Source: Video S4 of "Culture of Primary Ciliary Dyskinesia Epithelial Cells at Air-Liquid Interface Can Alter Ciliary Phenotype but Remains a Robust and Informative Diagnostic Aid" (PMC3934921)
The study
The authors compare nasal ciliated epithelium from people referred for testing for primary ciliary dyskinesia (PCD, an inherited disorder of motile cilia) in the fresh brush biopsy and after the cells are regrown and re-differentiated at an air-liquid interface (ALI). They assess ciliary beat frequency and beat pattern by high-speed video, and ultrastructure by electron microscopy.

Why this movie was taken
It shows cilia from one subject with PCD after ALI culture; a companion movie, Video S3, shows the same subject. The subject's ultrastructural defect and the diagnostic centre are not stated for this movie. It is a single greyscale transmitted-light view with no fluorescent marker. The methods describe a x100 objective, 37°C, and epithelium viewed sideways on for beat measurements. Recorded at 500 frames per second and played at 30; if every recorded frame was kept, frames are 2 ms apart and the 251 frames cover about 0.5 s. No clock or scale bar is visible in the frames supplied.

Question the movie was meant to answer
What is the motility of the cilia of this PCD subject after ALI culture?

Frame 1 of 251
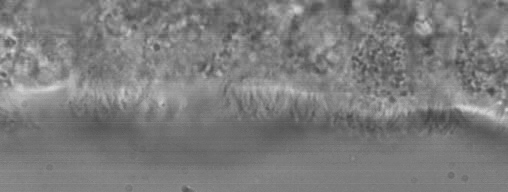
This is an edge of nasal epithelium regrown at an air-liquid interface from a person with PCD, seen side-on, with the cells' apical membranes facing the fluid. The multiciliated cells have re-differentiated: they carry tufts of fine, roughly parallel cilia, interrupted by stretches of smooth, bright apical border without visible cilia, which probably belong to non-ciliated cells or to cilia out of focus. The granular cell bodies behind them probably contain mitochondria and secretory or other vesicles, but transmitted light cannot identify these.

In healthy airway cilia, dynein arms burn ATP to slide the nine outer microtubule doublets past one another; structural links and the central pair help turn that sliding into a bend. Each cilium makes a forceful forward stroke and a recovery stroke, commonly around 10-15 times a second at 37°C, and neighbours coordinate to move mucus. PCD mutations can leave cilia static, stiff or beating abnormally.

About half a second of recording would capture five to seven normal beats, so the test is whether these cilia bend at all, and how. For now, most shafts project outward at similar angles, without an obvious travelling wave. One instant cannot distinguish immotile cilia from beating ones, and the underlying ultrastructural defect is not stated.

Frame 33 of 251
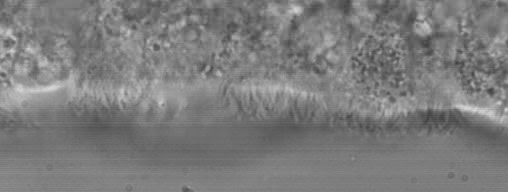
The cilia are holding still: across these 64 ms no tuft shows a forward or recovery stroke. Individual shafts keep the same angle, curvature and tip position at every moment sampled, roughly 10 ms apart, including the sparse, well-separated cilia between the two denser left-hand tufts, where a bend would be easiest to see. At 10-15 beats per second a healthy cilium would have gone through most or all of a cycle in this time, so its positions would differ clearly between samples.

The simplest reading is that dynein-driven sliding is not producing a visible bend, whether because the motors are missing or inactive or for another reason; the movie cannot tell which. The small grey-level changes along the apical border look like camera flicker and banding, not motion. A very slow beat, long pauses, or twitches too small to resolve remain possible, and the rest of the recording will test the first two.

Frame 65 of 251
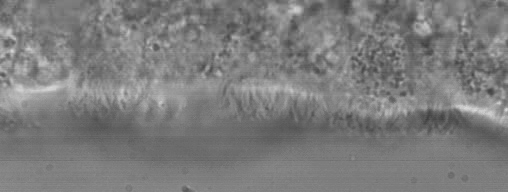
The cilia remain static: every tuft along the apical border keeps the same shaft angles and tip positions through this second 64 ms, including the well-resolved cilia of the central tuft and the short fringe over the granular cell. The stillness now spans about 128 ms, long enough for one to two healthy beats, so a pause between normal strokes is less likely. A slow, full-amplitude beat of even 4 Hz would have covered about half a cycle and displaced the tips visibly, leaving only much slower beating, longer pauses or unresolved twitching.

The cells carrying the cilia do not rock either, and their granules hold their places, so no visible force is reaching the tissue from beating neighbours. The small specks beyond the cilia also stay put, but they are weak evidence against fluid flow because they may be stuck to glass or lie in the optics. Which part of the axoneme fails is still unresolved.

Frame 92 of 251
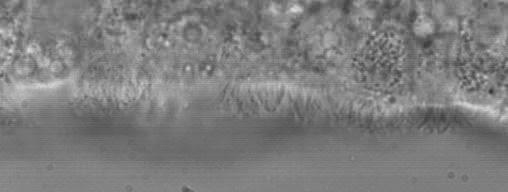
The cilia stay motionless up to frame 90, with shafts and tips in every tuft still in place. That extends the stillness to about 178 ms, roughly two normal beats, so axonemal sliding is still producing no visible bend.

Over frames 91-92 the shafts begin to look different, but this is not a stroke. Granules, vesicles and cell borders deep in the epithelium change at the same moment, while the apical border stays almost where it was. A ciliary beat would move shafts without remodelling cell interiors. The change builds from one frame to the next, so the focal plane has probably started to shift, bringing other cilia and organelles in these cells into focus.

The specks beyond the cilia look unchanged despite the refocus, so they probably lie in the optics and say nothing about fluid flow. The new plane should show whether a second set of cilia is also static.

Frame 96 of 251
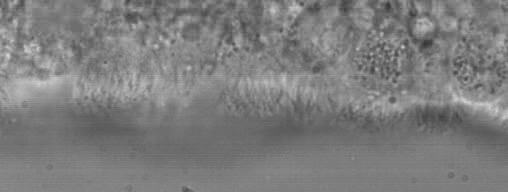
The cilia still show no recognisable stroke, but this interval is a weak test because the focal plane is moving through the epithelium. Shafts that looked like long lines become shorter, speckled segments in all the tufts together, while granules deep in the cells blur or sharpen in step. That fits an optical section passing through successive rows of a ciliary carpet several cilia deep, with shafts tilted out of the plane. A beat would swing the tips without changing cell interiors.

Passing through depth also shows that the granular cell beside the right-hand tuft is packed with granules at several levels. It is possibly secretory, though granules alone do not prove it.

The change builds over successive frames, so it is a continuing refocus. Covering this much depth in 8 ms would be fast for manual focusing, so frames may have been omitted and elapsed times here are unreliable.

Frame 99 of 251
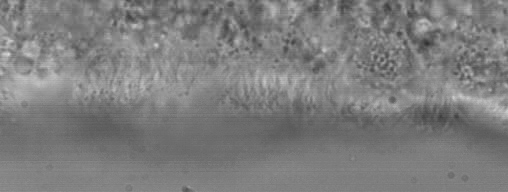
The cilia still make no recognisable stroke as the focus moves on through the epithelium. In the left tuft, faint shafts now appear well behind the earlier fringe, overlying what had looked like cell body. Near the right-hand granular cell, fine shafts cross the line of the apical border. The ciliated surface therefore probably tilts or curves in depth, so cilia rooted on cells at other levels come into view. They appear where they stand rather than swinging in from a neighbouring position, as a bending cilium would.

The granular cell supports this: its granules fade or sharpen in place, and one near its lower edge turns from dark to bright, a contrast reversal expected when a small refractile body passes through focus. This is not evidence of granule transport or secretion.

These newly visible cilia have not yet been held in focus long enough to call them immotile; that needs a stable plane.

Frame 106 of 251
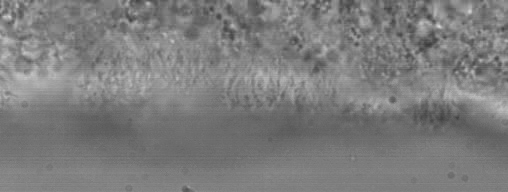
The cilia still show no forward or recovery stroke while the focus continues through the carpet. The central tuft's speckled segments give way to longer, gently curved shafts, and more fine shafts emerge behind the left tuft. This builds gradually, with no tip swinging out and returning, so the curvature is probably the resting shape of cilia at this level, not a bend being made by dynein. The right-hand tuft changes contrast but stays rooted over the same patch of apical border.

Two granular cells flank that tuft, and both change with the refocus. The nearer one loses its crisp granule cluster, whereas in the far one granules come to outline a smoother, granule-poor area, possibly the nucleus or a large vacuole. An optical section moving through fixed contents explains both without secretion or granule movement. Small twitches could still hide in this refocus, so immotility at these levels remains untested.

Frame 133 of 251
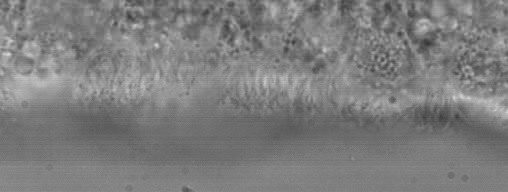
The cilia still make no visible stroke, and the new levels now get a brief test. While focus pauses (frames 111-119), the long shafts of the central tuft, the faint ones behind the left tuft and a curved outlying shaft beside the right tuft keep their shapes and angles. At the nominal rate, this pause lasts only 16 ms, about a fifth of a healthy beat: it argues against a stroke in progress, not against slow or intermittent beating.

Focus then reverses. The tufts pass back through their frame 106 appearance near frame 124, and by frame 133 the nearer granular cell again shows its crisp granule cluster, in the same place. A ring-shaped vesicle deep in the left epithelium appears during the pause and fades on the way back. This return supports optical sectioning through fixed contents and argues against granule secretion. Cilia changing appearance and returning could resemble a beat, but here the cell interiors change and return with them.

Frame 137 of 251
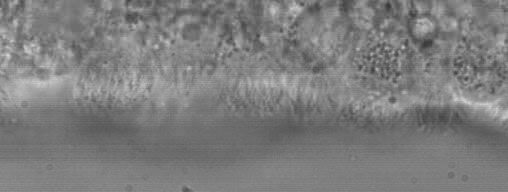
The cilia still make no visible stroke as focus continues back through the epithelium. The right-hand tuft is the best check: its shafts lose contrast but stay rooted beside the same bright edge of apical membrane, with no tips sweeping sideways. In the left and central tufts, shafts break into finer speckle in place, as expected when tilted cilia are cut at a different level.

The granular cells show that the optical section is moving, not the cilia. In both, pale-centred granules become dark dots within the same clusters, including one near the lower edge of the far cell. Thin-walled vesicles at the left end fade at the same time, while a smooth, rounded area, possibly a nucleus, becomes better outlined above the gap between the central tuft and the nearer granular cell. None of this requires granule transport or secretion.

At the nominal rate this interval is only 8 ms, about a tenth of a healthy beat, so it adds little evidence on slow or intermittent beating.

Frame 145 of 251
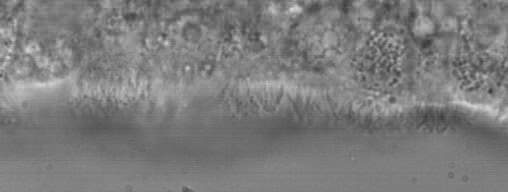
The cilia still make no visible stroke, and the slowing focus drift now resolves individual shafts again. In the central tuft, speckle gives way to separate shafts, some leaning toward each other in small V-shaped groups. These groups sharpen in place and keep their angles, so they are probably static cilia at slightly different resting tilts, not neighbours caught at different beat phases. In other work, cilia in PCD can be poorly aligned, but shaft angles in one optical section cannot show how the basal bodies are oriented. The right-hand tuft also resolves into distinct shafts without tips sweeping.

Both granular cells show denser granule networks within unchanged cell outlines. More granules come into focus around the smoother part of the far cell, as expected if they fill its cytoplasm in depth, with no sign of release at the apical membrane. At the nominal rate this covers only 16 ms, too short to exclude slow or intermittent beating.

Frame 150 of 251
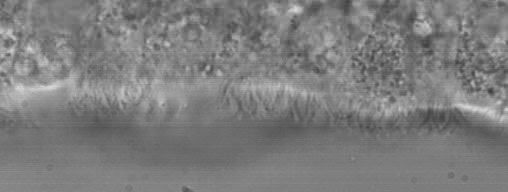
The cilia still make no visible stroke, and by frame 150 the focus has come back almost to the level where the recording began. The same shafts are there again, with the same angles, curvature and tip positions as at the start, in the left, central and right-hand tufts alike. They were last seen at this level about 120 ms earlier at the nominal rate. If they had been beating while out of view, all of them would be unlikely to return at the same point of the cycle together. This return is therefore stronger evidence for static cilia than the 10 ms interval itself, and omitted frames would only lengthen the gap.

In healthy airway epithelium neighbouring cilia usually beat slightly out of phase, so even a short interval should catch some in the fast forward stroke. None are seen in three tufts, although very small twitches or a shared pause could escape.

The cell interiors return as well. A dark granule near the far granular cell's apical membrane is back in its place, as expected from optical sectioning through fixed contents without secretion.

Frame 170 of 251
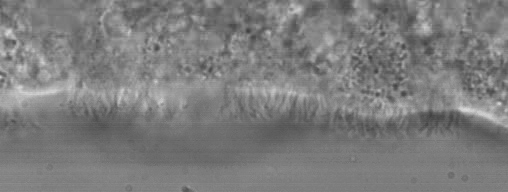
The cilia hold still while the focus pauses at the starting level. From frame 150 to 167 the leaning, curved shafts of the central tuft, including the bent group at its left end, keep the same curvature and tip positions, as do those of the left and right-hand tufts. At the nominal rate that is 34 ms, a third to half of a healthy beat, so normally beating cilia would have moved visibly. These are the same cilia that were still for the first 178 ms, so the pause extends the test in time rather than in depth. Their unchanged resting shapes make a slow, continuous full-amplitude beat unlikely; rare strokes while they were out of focus remain possible.

By frame 170 the central tuft shows straighter, more parallel shafts, but granules sharpen in the nearer granular cell and a rounded vesicle gains an outline at the left end, so focus has moved again. This view was not passed on the first excursion, so the section is probably now on the opposite side of the starting level. The V-shaped groups noted earlier may therefore partly be shafts overlapping in depth, rather than neighbours with different resting tilts.

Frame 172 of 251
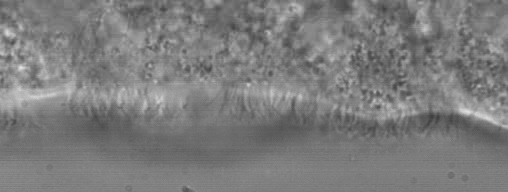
The cilia still make no visible stroke, though focus is moving again and these nominal 4 ms are only about a twentieth of a healthy beat. In the central tuft, curved shafts gain contrast at the left end while those at the opposite end fade, and the tuft keeps its place on the apical membrane. Dynein-driven bending would not also change the cell interiors: the rounded vesicle in the left-end cell loses its outline in place, and granules change contrast in the far granular cell. A fading vesicle outline is therefore not evidence of fusion or secretion.

The left-end cell's bright apical border shortens mainly from its outer end, as expected if a domed membrane is cut at a new depth. No shafts have appeared along its smooth middle stretch at the levels shown here, which favours a non-ciliated surface over the out-of-focus cilia considered at first. Short shafts lie just beyond its outer end, probably rooted on a neighbouring cell or at another depth.

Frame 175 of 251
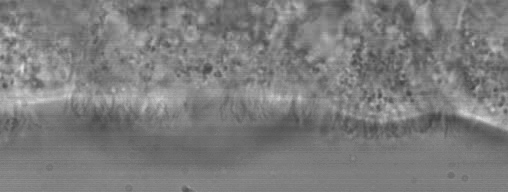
The cilia still make no visible stroke while the focus moves deeper or shallower through the carpet. In the right-hand tuft, the two dark shafts nearest the far granular cell blur toward each other but keep their place on the apical membrane, and a fainter shaft gains contrast beside them without swinging in. The central tuft's long curved shafts break into shorter, wavier pieces, probably because tilted cilia are being cut at another level.

The far granular cell changes in step: a pale-rimmed granule with a dark centre emerges near its apical membrane while a bright granule deeper inside stretches and dims. Optical sectioning explains this without granule formation or release. At the left end, the apical border softens and lies slightly nearer the fluid, consistent with the domed membrane suggested earlier, and its middle stretch still shows no shafts.

These nominal 6 ms add little about slow or intermittent beating.

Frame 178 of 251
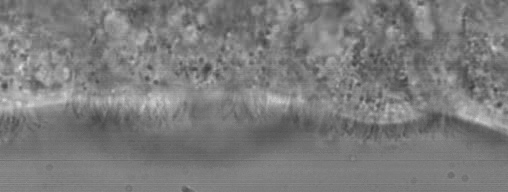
The cilia still make no visible stroke as the focus keeps moving. At the side border of the left-end cell, one strongly curved shaft on the neighbouring ciliated cell gains contrast and then holds the same bend to frame 178. It is probably a resting curve, since a beating cilium would pass its bend toward the tip. The two cells meet sharply here: smooth apical membrane on one side, cilia on the other. In the central tuft, several long shafts fade in place.

Rounded vesicles gain outlines in the left-end cell, and small dark granules emerge in its neighbour, as expected from optical sectioning.

The nearer granular cell now shows a pale, beaded band beneath its domed apical membrane, with short cilia along the outer side. The band may be ciliary bases or rootlets, or simply granules out of focus. If those cilia belong to this cell, it is multiciliated, which weakens my earlier suggestion that it is secretory.

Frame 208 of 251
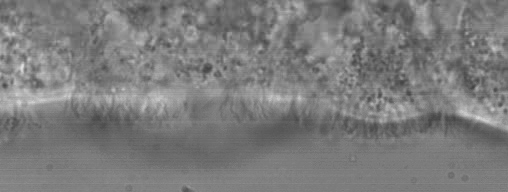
The cilia hold still through the longest focus pause since the refocusing began. From frame 183 to 203, the strongly curved shaft beside the left-end cell keeps its bend, and the leaning shafts of the central tuft and the short fringe on the domed granular cell keep their angles. At the nominal rate that is 40 ms, about half a healthy beat. Normally beating cilia would have moved visibly, so dynein is producing no visible bend at this level either, and the curved shaft is more firmly a resting shape. Intermittent beating remains possible.

By frame 208 the focus is moving back the way it came, and the view seen near frame 175 returns with the tufts in the same arrangement. The left-end cell regains a rounded internal outline and a sharper apical membrane as the shafts of the central tuft change, so this is not a stroke. Dark granules now lie just inside the domed cell's pale band, and its fringe still follows the membrane. That modestly favours cilia belonging to this cell, without settling whether the band contains ciliary bases.

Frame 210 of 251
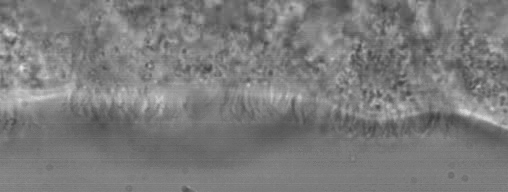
The cilia still make no visible stroke as focus continues back through the carpet. At this level, last seen near frame 173, every tuft reappears with the same shaft positions and curvature about 74 ms later at the nominal rate, close to a full healthy beat. In the central tuft, uneven, leaning shafts give way to a row of evenly spaced ones with a similar gentle curve, and pale streaks sharpen where they meet the apical membrane. The curve is probably a resting shape, since beating neighbours would usually show graded bend phases and would not all return unchanged. The regular spacing suggests that this cell has assembled and anchored many cilia, so the visible failure is in movement rather than in making cilia. The streaks may be ciliary bases, but overlapping shafts could look the same.

The cell interiors change in step: a large dark granule above the gap between the left and central tufts fades in place, a small ring-like granule appears to its left, and the left-end cell loses its rounded outline. Refocusing explains these changes without granule release.

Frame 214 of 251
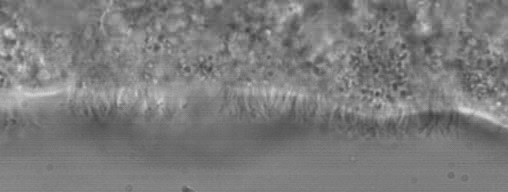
The cilia still make no visible stroke as the focus retraces the level seen near frame 171, where every tuft has its earlier arrangement. The right-hand tuft could be mistaken for a sweep: its dark shafts fade while another group darkens closer to the bright apical border of the far granular cell. However, the second group emerges while the first is still in place, and both appear where they stood at frame 171, so these are probably different cilia at different depths, not one bundle swinging across. In the central tuft, the row stays rooted and keeps its gentle curve, while the dark pair at its right end gives way to finer shafts. That supports a resting curvature.

The far granular cell changes in step: a ring-like granule near its apical membrane fades, a small one beside it brightens in place, and deeper granules change contrast. A thin curved outline, perhaps a vesicle or cell border, also sharpens deep in the left epithelium. None of this requires secretion.

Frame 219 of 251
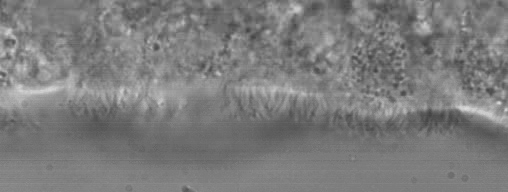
The cilia still make no visible stroke as the focus drifts back almost to the level where the recording began. Much of the change in the central tuft comes by frame 216; longer shafts then stand out from the apical membrane, some converging in V-shaped groups close to those seen at the start. The even row described at frame 210 was therefore partly a product of depth, and its regular spacing is weak evidence for orderly ciliary anchoring. The right-hand tuft darkens over the same patch of membrane without sweeping. Cilia returning to the same positions for a second time make continuous slow beating unlikely.

The cell interiors change in step. The domed cell's granules resolve into distinct dots within the same outline, while its pale band looks finely streaked in line with the fringe outside. That modestly favours ciliary bases and a multiciliated cell, though overlapping shafts could look similar. In the left-end cell, a rounded vesicle beneath the smooth apical membrane gains a clearer outline without reaching or fusing with it.

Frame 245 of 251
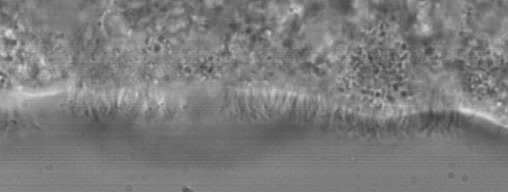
The cilia hold still through another focus pause, back at the level where the recording began. From frame 219 to 236 the converging shafts of the central tuft, the fringe on the domed granular cell and the right-hand tuft keep their angles and tip positions, and these are the positions they held in frames 1-90 and 150-167. At the nominal rate the pause lasts 34 ms, a third to half of a healthy beat. The same cilia have now been found in the same resting shapes three times over about 470 ms, five to seven healthy beats, which argues against a shared rest between strokes and against slow continuous beating. Rare strokes during refocusing or very tiny twitches could still escape.

By frames 241-245 the focus has moved to the level crossed near frames 171 and 214. The central tuft's V-shaped groups become more parallel, again suggesting shafts overlapping in depth, while granules change contrast in both granular cells. The left-end cell's rounded vesicle becomes better outlined but stays beneath the smooth apical membrane, without fusing. The domed cell's pale band narrows toward a smooth line following its membrane, which weakens the case that its streaks were ciliary bases.

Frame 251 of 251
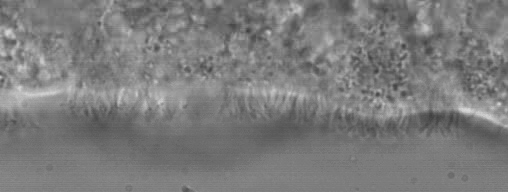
The cilia end the recording as they began, holding still. Now that focus has settled, shafts in all the tufts, including the fringe on the domed granular cell, keep their angles and tip positions to frame 251. The left-end cell's vesicle and smooth apical membrane also stay put. These nominal 12 ms are only about a seventh of a healthy beat, but this level was crossed twice before and its cilia stand where they stood then.

Taken together, the first 178 ms, the later focus pauses and the repeated returns to the same shapes show visibly static cilia on several cells and at several depths. These cells were regrown in culture and built cilia that do not beat, away from infection or inflammation in the nose, which fits an inherited motor defect. Culture itself may add to it: in other work, some PCD samples with mostly static but some moving cilia became completely static after culture (PMC7700393). Immotile cilia can accompany outer dynein arm loss (PMC13256310), but cilia with DNAH11 variants can also be nearly static, and those variants leave the ultrastructure normal (PMC7690114), so this movie cannot identify the defect. Very tiny twitches and rare strokes during refocusing remain untested.

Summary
This nasal epithelium, regrown at an air-liquid interface, built multiciliated cells whose cilia did not visibly beat. In healthy cilia, dynein uses ATP to slide outer microtubule doublets. Structural links and the central pair help shape that sliding into a forward and a recovery stroke, which moves mucus. Here, shafts in every tuft kept their angles, curvature and tip positions from frames 1 to 90 (0-178 ms), about two normal beats, and the cilia fluctuated no more than the cell bodies behind them.

From frame 91, focus moved through the epithelium. Shafts changed appearance together with granules and vesicles inside the cells, so these changes were not strokes. Focus went to one side of the starting level (held at frames 111-119), returned to it (150-167), went to the other side (183-203), returned again (219-236) and ended in between (241-251). At each return the same shafts stood in the same shapes, so the same cilia were found unmoved three times over about 470 ms at the nominal rate. I saw no clear granule release. The rapid refocusing suggests omitted frames, so later times are uncertain; omitted frames would only lengthen the period without visible displacement.

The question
The movie answers this clearly for visible beating: after ALI culture, the cilia in this field are static, with no measurable beat frequency or stroke pattern. Frames 1-90 and the two returns to that level are the strongest evidence; the holds at frames 111-119, 183-203 and 241-251 extend it to other depths. Companion movies show that beating is easily seen under comparable recording conditions: cultured cilia from a non-PCD subject (Video S2) beat at about 16 Hz, so culture alone need not stop cilia.

The same PCD subject's cilia in Video S3 do move, abnormally and at about 24 Hz at the stated frame rate. S3 is probably the fresh biopsy, although its caption does not say; if so, this subject's cilia changed from moving abnormally to static after culture, rather than simply keeping their phenotype. In other work, some PCD samples with mostly static and some moving cilia became completely static in culture (PMC7700393). Stasis away from nasal infection or inflammation fits an inherited defect, but this movie cannot identify it or separate it from an effect of culture. Very tiny twitches and rare strokes during refocusing could escape, and one field may not represent the culture.

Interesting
1. The domed granular cell carries a short ciliary fringe (frames 178-251). It may be a granule-rich multiciliated cell, or one with mixed secretory and ciliated character; the fringe could also belong to a neighbour. Confidence is low to moderate. Staining for acetylated tubulin, FOXJ1 and MUC5AC with three-dimensional imaging would test this.

2. Some resting cilia are curved; the strongly bent shaft beside the left-end cell held its bend through frames 183-203. Static axonemes may be locked in a bend, or deformed by growth or handling. Confidence is moderate that the curve is static, low about its cause. Electron tomography, and adding ATP to demembranated cilia, could help separate these explanations.

3. Central-tuft shafts converge in V-shaped groups at and near the starting level (frames 1-90, 145, 219-236) but look parallel at another (frames 170, 245), and each pattern returns whenever its level does. They are therefore fixed arrangements, not beat phases. Poor alignment is possible, and disorientation of cilia in PCD has been reported, perhaps as a secondary change (PMC3292478), but overlap in depth fits equally well. Confidence is low. Basal-foot orientation in electron micrographs, compared with healthy ALI cultures, would decide.

